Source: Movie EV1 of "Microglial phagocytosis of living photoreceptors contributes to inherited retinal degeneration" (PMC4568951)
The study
The authors use rd10 mice, a model of retinitis pigmentosa with a mutation in the rod gene Pde6b, and ask how microglia, the resident immune cells of the retina, relate to photoreceptors while rods degenerate.

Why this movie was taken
It is part of the live imaging of microglia in the outer nuclear layer, the layer of photoreceptor cell bodies. A retina from an rd10, CX3CR1 GFP/+ mouse aged P21-24 was explanted, laid flat with photoreceptors uppermost, and kept at 32°C in flowing oxygenated Ringer's solution. No drug treatment is described. Green: GFP in microglia. Blue: Hoechst 33342, all nuclei in the layer. Red: propidium iodide, which viable cells exclude; red overlapping green looks yellow. Single panel; confocal stacks taken once a minute, shown as maximum-intensity projections. The printed clock runs from 0 to 51 min. No scale bar is visible in the frames supplied.

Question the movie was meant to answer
How do the microglial cell and its processes behave over time in relation to nearby photoreceptor cell bodies?

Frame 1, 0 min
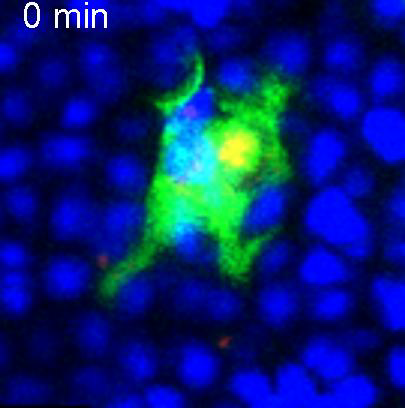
A microglial cell has moved in among the rod cell bodies of a degenerating retina and is pressed closely against several of them. In a healthy retina, microglia live mainly in the plexiform layers, sampling synapses with fine, branched processes and largely staying out of the outer nuclear layer. In rd10, defective PDE6β lets cGMP build up in rods, and at P21-24 rod loss is near its height, which draws microglia into this layer.

This cell's GFP shows a broad body with a few stout arms, closer to an activated, phagocytic shape than a finely branched surveying one. One thin process curves around the edge of a neighbouring nucleus, and a forked arm partly brackets another. Both nuclei are mostly free of propidium iodide, so those cells probably still have intact membranes, though stressed cells can also exclude the dye. A compact propidium-iodide-positive mass overlaps the body, probably a dead cell or its remains already taken up. One of the Hoechst-stained nuclei over the body is presumably the microglia's own; because the stack is projected, other overlaps could be cells lying above or below.

The test is whether these contacts are passing touches, or lead to engulfment, and whether the targets are already dead.

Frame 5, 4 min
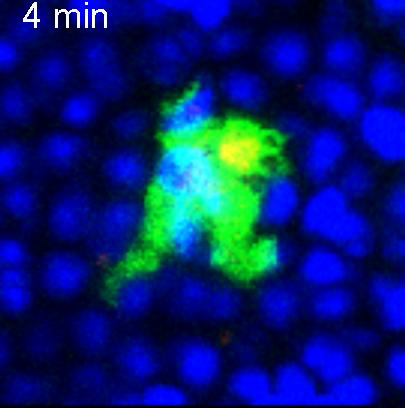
The microglial cell is probing neighbouring rods and letting them go within minutes, while its body stays in place. The thin process kept growing around its neighbour's nucleus until about 2 min, tracing roughly half of its outline, then shrank to a stub by 4 min. That nucleus stayed where it was and without clear propidium iodide, so this contact was a passing touch rather than engulfment.

Other arms turn over just as fast. The arm on the side of the dead mass withdrew within the first minute, and the forked arm lost its prong before sending out a blunt hook by 4 min, which overlaps the edge of the same nucleus it had bracketed at 0 min. Such speed fits local actin assembly and disassembly, probably guided by surface cues on stressed rods, such as exposed phosphatidylserine.

The propidium-iodide-positive mass stays within the body throughout this remodelling, which favours cargo already taken up. Beside it, the cell margin has broken into small loops, perhaps ruffles or forming vacuoles.

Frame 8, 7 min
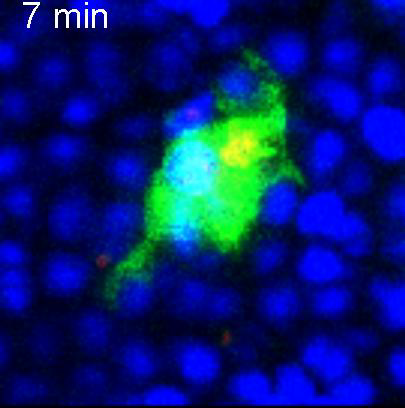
The microglial cell has switched its probing to a different rod while its body stays in place. The hooked arm collapsed within a minute, and by 5 min faint GFP appeared at the opposite end of the cell. By 7 min this had grown into a process bracketing much of a nucleus that shows no clear propidium iodide. Retraction at one end with extension at the other suggests that actin and membrane are being redeployed, though contact alone does not show a decision to engulf.

Near the body's centre, microglial cytoplasm has spread over a large round nucleus whose edge was partly bare at 4 min. This could be a phagocytic cup closing around a rod, but the projection cannot exclude cytoplasm sliding above it, or this being the microglia's own nucleus.

The propidium-iodide-positive mass stays inside but looks patchier, perhaps from being deformed or broken up. The loops beside it opened and drew out into a thin spike, which favours ruffles over vacuoles.

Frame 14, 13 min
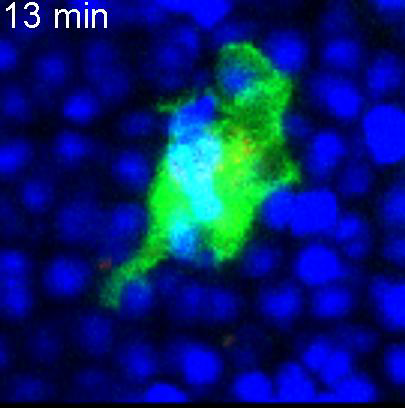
The microglial cell has returned to a rod it had just released, and this time it surrounds it. The process bracketing that rod thickened, then withdrew by 9-10 min, while the opposite margin sent a thin curved arm around the nucleus its forked arm had touched at 0 and 4 min, and dropped it by 11 min. Two arms then rose around the first rod and met by 12 min. At 13 min GFP also overlaps part of its nucleus, which shows no clear propidium iodide. This resembles a phagocytic cup around a cell with an intact membrane, and the quick return suggests a persistent local cue. The nucleus has not been drawn inward, so uptake is unproven.

The propidium-iodide-positive mass lost about half its signal between 7 and 9 min, recovered slightly at 12 and was scattered specks by 13. A speck outside the cell did not fade in step, so bleaching alone is a poor explanation. The sudden drop and partial rebound fit breakup or movement out of the imaged depth better than steady digestion. An elongated Hoechst-stained body became distinct beside the large round nucleus, either cargo or the microglia's own nucleus.

The GFP-poor pocket at the margin re-formed and persisted, so a vacuole is more plausible than I suggested.

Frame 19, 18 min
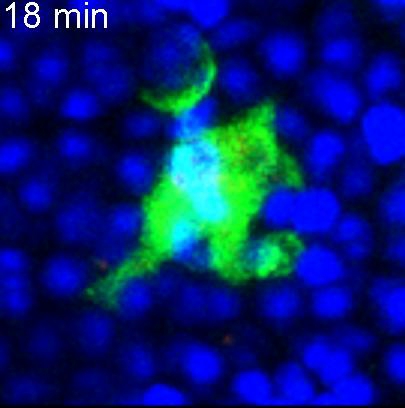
The microglial cell has let go of the rod it had seemed to be swallowing and is now forming cups around two cells it touched earlier and released. The first cup opened at 14 min, left the nucleus bare by 15, briefly reached around it again at 16, then withdrew. That nucleus stayed in place without clear propidium iodide, so even a nearly closed ring here is reversible.

From 16 min, a crescent thickened around a large, faintly Hoechst-stained cell body, the same one the thin process traced at 0-2 min. A thin GFP-positive neck, running over a small bright nucleus, joins the crescent to the body. Meanwhile the lower arm hooked under the nucleus it had touched at 0, 4 and 9-10 min, ringed it by 17 min and covered much of it by 18. Each arm is therefore returning to its own neighbour, through a lasting cue on that cell or simply because it is within reach. Fast, thin-edged advance followed by thickening suggests actin-driven phagocytic cups, though neither target shows propidium iodide or has been carried to the body, so uptake remains open.

The GFP-poor pocket opened outward at 15 min and then partly filled, so a gap between ruffles now seems likelier than the vacuole I favoured.

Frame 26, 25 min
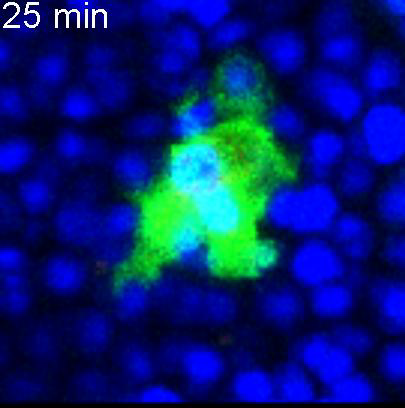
The microglial cell has abandoned one cup, tightened another and returned to a third cell, so it handles several neighbours at once with different outcomes. The crescent around the large, faint cell body shrank from 19 min and was almost gone by 22, releasing it again without clear propidium iodide. By 23 min a thin veil from the upper margin had reached around a rod nucleus, the same one it fully ringed at 12-13 min; it nearly ringed it at 24 and overlay it at 25, with the nucleus still in place.

The lower cup behaved differently: it covered its nucleus on all sides from 18 min and thickened into a compact lobe by 22. By then that nucleus lay in a GFP-poor hole at the base of the lobe, pulled about half its own width toward the body since 17 min. At 25 min the lobe had drawn back to a small bud, and the nucleus had slid outward again to near its earlier place. Movement back and forth with the lobe suggests that the microglia grips this rod, which overlap alone would not explain, but the cell has not carried it inward.

Faint propidium iodide lingers in a GFP-poor area of the body, probably residue in a digestive compartment. The elongated Hoechst-stained body stays smooth and central, which slightly favours the microglia's own nucleus.

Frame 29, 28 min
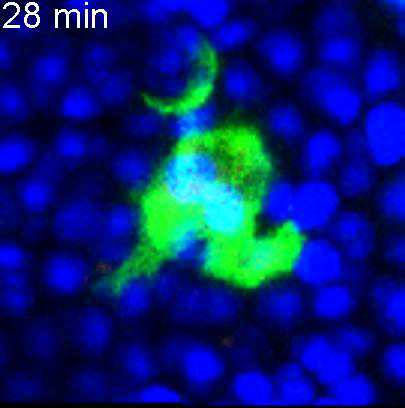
The microglial cell has dropped the cup on the upper rod and gone back to the large, faintly stained cell body, now for a third time after 0-2 and 16-18 min. A thin arc reappeared there at 26 min, lengthened by 27 and thickened by 28, hugging nearly half the outline. Meanwhile, the veil over the adjacent rod nucleus thinned and was gone by 27-28 min, leaving that nucleus bare and in place. Visits about ten to fifteen minutes apart strengthen the idea of a lasting cue on particular cells, although the same arm reaching out repeatedly from a fixed base would also do this. GFP overlapping the Hoechst signal between body and crescent marks the thin connecting neck.

The lower bud did not keep contracting: it swelled, then pushed out by 28 min as a blunt arm against another propidium-iodide-free nucleus. The nucleus ringed at 17 min is still at its base, covered by GFP on all sides in projection. Faint propidium iodide persists in the GFP-poor area, so clearance of that residue appears slower than the probing.

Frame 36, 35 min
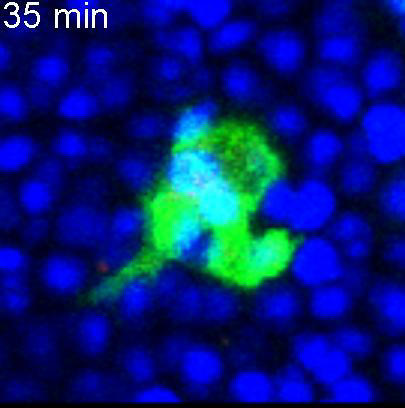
The microglial cell has released the large, faintly stained cell body for the third time and entered a quieter phase, making no new cup by 35 min. The share of its outline remodelled each minute fell from about 16% during the probing to about 5% by 32-35 min. The crescent collapsed to a short wedge within a minute and had shrunk to the near side by 32 min, leaving its target in place without propidium iodide. It drew back over the small Hoechst-stained nucleus between target and body, which supports that route as the connecting neck. GFP still overlaps this nucleus, so cytoplasm may be clinging to it, though it has not been pulled inward.

The lower arm stopped advancing and rounded up, drawing back slightly from its neighbour. The nucleus it ringed earlier stays covered within its lobe, compatible with held cargo or a cell covered in projection. The opposite process stretched and thinned modestly.

In the upper body, the GFP-poor area widened and became mottled while its propidium iodide stayed faint. Swelling digestive vacuoles could exclude GFP this way, but thinning cytoplasm would look similar.

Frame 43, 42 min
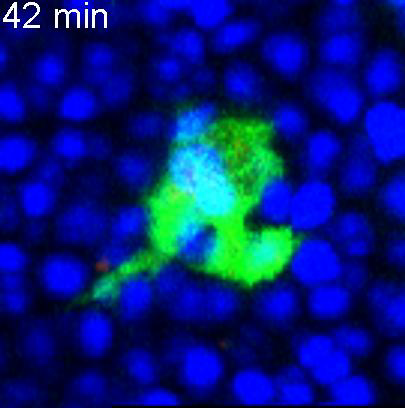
The microglial cell stays in its quieter phase: it makes no new cup in these seven minutes, and its body holds its place. Its outline changes by only about 5% of its area per minute, so protrusive actin activity has probably fallen, or the cell is occupied with cargo. The lower lobe keeps its Hoechst-stained core and a short point toward the adjacent propidium-iodide-free nucleus, without surrounding it. Such stability fits retained cargo better than a passing probe, but overlap in projection remains possible.

The long process narrows and ends in a fine tip. Just behind the tip, its GFP now overlaps a faint, rounded Hoechst-stained body, either a cell it has grown across or one above or below it. It runs beside a small propidium-iodide-positive speck without enclosing it, so nearby debris does not evidently trigger a cup here.

GFP thins over the small nucleus at the former neck, which stays in place, suggesting that the clinging cytoplasm is withdrawing rather than engulfing it. The upper body remains mottled with faint propidium iodide, consistent with slow digestion, though no discrete vacuole is resolved.

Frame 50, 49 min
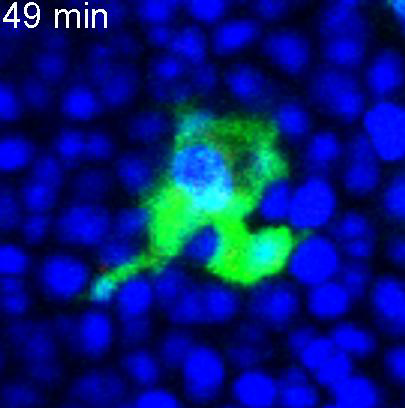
The microglial cell is still in its quieter phase, with the clearest change inside its upper body. The mottled GFP-poor area gradually darkened and merged into a larger pocket by 47-48 min, while its propidium iodide remained faint. Digestive vacuoles that fuse or swell would displace cytoplasmic GFP like this, but thinning cytoplasm remains possible. A faint Hoechst-stained body also shows at the pocket's edge, so a nucleus there could exclude some GFP.

Cytoplasm also slid off the nucleus in the notch between the two lower parts of the body, leaving it mostly bare by 46 min and still in place: another contact without uptake. The lower lobe kept its Hoechst-stained core, and its point drew out into a fine filament beside the adjacent nucleus without bracketing it. The long process lost its finest tip, and the Hoechst-stained body under its end became much clearer.

GFP over the large round nucleus had been falling slowly and dropped sharply at 49 min, while the elongated one keeps strong overlap. Because GFP normally diffuses into nuclei, this favours the elongated one as the microglia's own and the round one as a rod, covered or engulfed. In that same minute the small neck nucleus lost about a third of its Hoechst signal and an outside propidium-iodide speck halved, so the imaged depth probably shifted and exaggerates the contrast.

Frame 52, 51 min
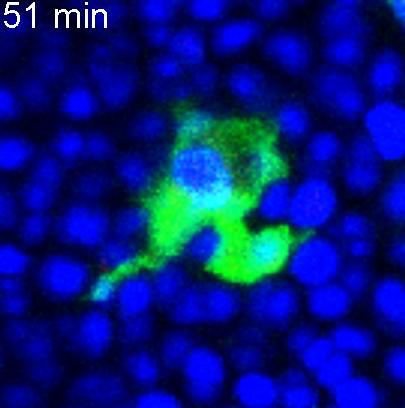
The microglial cell ends the movie still in its quieter phase, making no new cup and releasing no further neighbour. The long process thins slightly and stays beside the propidium-iodide-positive speck without enclosing it, its end still over a Hoechst-stained body. The filament from the lower lobe lengthens only slightly past the adjacent nucleus. The lobe's Hoechst-stained core stays put, so retained cargo remains plausible but unproven.

The GFP-poor pocket in the upper body goes on enlarging and darkening to 51 min, and GFP over the large round nucleus falls further, while the lower body and lobe stay bright. A loss spread across the whole upper body fits cytoplasm thinning or moving there, or that region leaving the imaged depth, better than one swelling vacuole. It also leaves the round nucleus's identity open.

Across the movie, the cell repeatedly touched, nearly ringed and released rods without clear propidium iodide, each arm returning to the same neighbour. Membrane rupture therefore is not needed to attract a cup, but no complete uptake of an intact rod was resolved.

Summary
In rd10, the Pde6b mutation kills rods, and microglia enter the layer of rod cell bodies, where they probe cells and clear remains. This microglial cell holds its place while its arms, probably actin-driven, extend and retract within minutes. At 0 min its body overlaps a compact propidium-iodide-positive mass, probably engulfed debris, which loses half its signal between 7 and 9 min and is reduced to specks by 13, with faint signal remaining later.

From 0 to 28 min three parts of the cell each return to their own neighbour. One arm curves around a large, faintly stained cell body at 0-3, 16-22 and 26-29 min. The upper margin brackets a rod at 6-8 min, fully rings it at 12-13, opens, and covers it again at 23-26. The lower arm touches one nucleus at 0, 4 and 9-10 min, rings it at 17 and keeps it covered by GFP, apart from a partial opening at 25, through 51 min. After about 28 min, new cups cease, and outline remodelling falls from about 16% to 5% of the cell's area per minute.

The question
The movie answers this partly. It shows clearly that the microglial cell stays in place and repeatedly contacts, partly or fully surrounds and releases neighbouring rods that show no clear propidium iodide. Membrane rupture is therefore not required to attract a cup, although these rods may already be stressed or dying.

It does not settle whether the cell swallows intact rods. The best candidate is the rod in the lower lobe. It is covered from 18 min, shifts about half its width toward the body by 22 and slides back by 25, as if gripped, but it never reaches the body or takes up propidium iodide. Maximum-intensity projection cannot separate enclosure from overlap. In the same kind of rd10 explant, repeated contacts occasionally end in engulfment, with the rod carried toward the microglial body and sometimes becoming propidium-iodide-positive afterwards [PMC4958518]; that sequence is not completed here. One cell without comparison tissue cannot show whether contact harms rods.

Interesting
1. The cell returns to three released targets, with visits roughly 5 to 15 min apart. Certain rods may carry a lasting "eat-me" cue, such as phosphatidylserine. I am confident of the returns, less so of the cue: each arm revisits the neighbour nearest its base, so repeated reach from a fixed body explains them as well. Label phosphatidylserine live, mask it, and compare revisit rates with chance.

2. The propidium-iodide-positive mass fades abruptly at 7-9 min, while faint residue persists at 42. A speck outside the cell does not fade in step, so bleaching alone is unlikely. Rapid breakup followed by slow digestion is possible, but a change of depth would also fit the sudden drop and brief rebound; my confidence is low. Image lysosomal and pH reporters in full z-stacks, with and without blocking acidification.

3. Cup-making stops after about 28 min, while the lower lobe retains its core. Cargo may occupy membrane and actin, limiting further probing. My confidence is low: explant decline or light damage could do the same. Compare cells with and without verified cargo, at different light doses and over longer recordings.

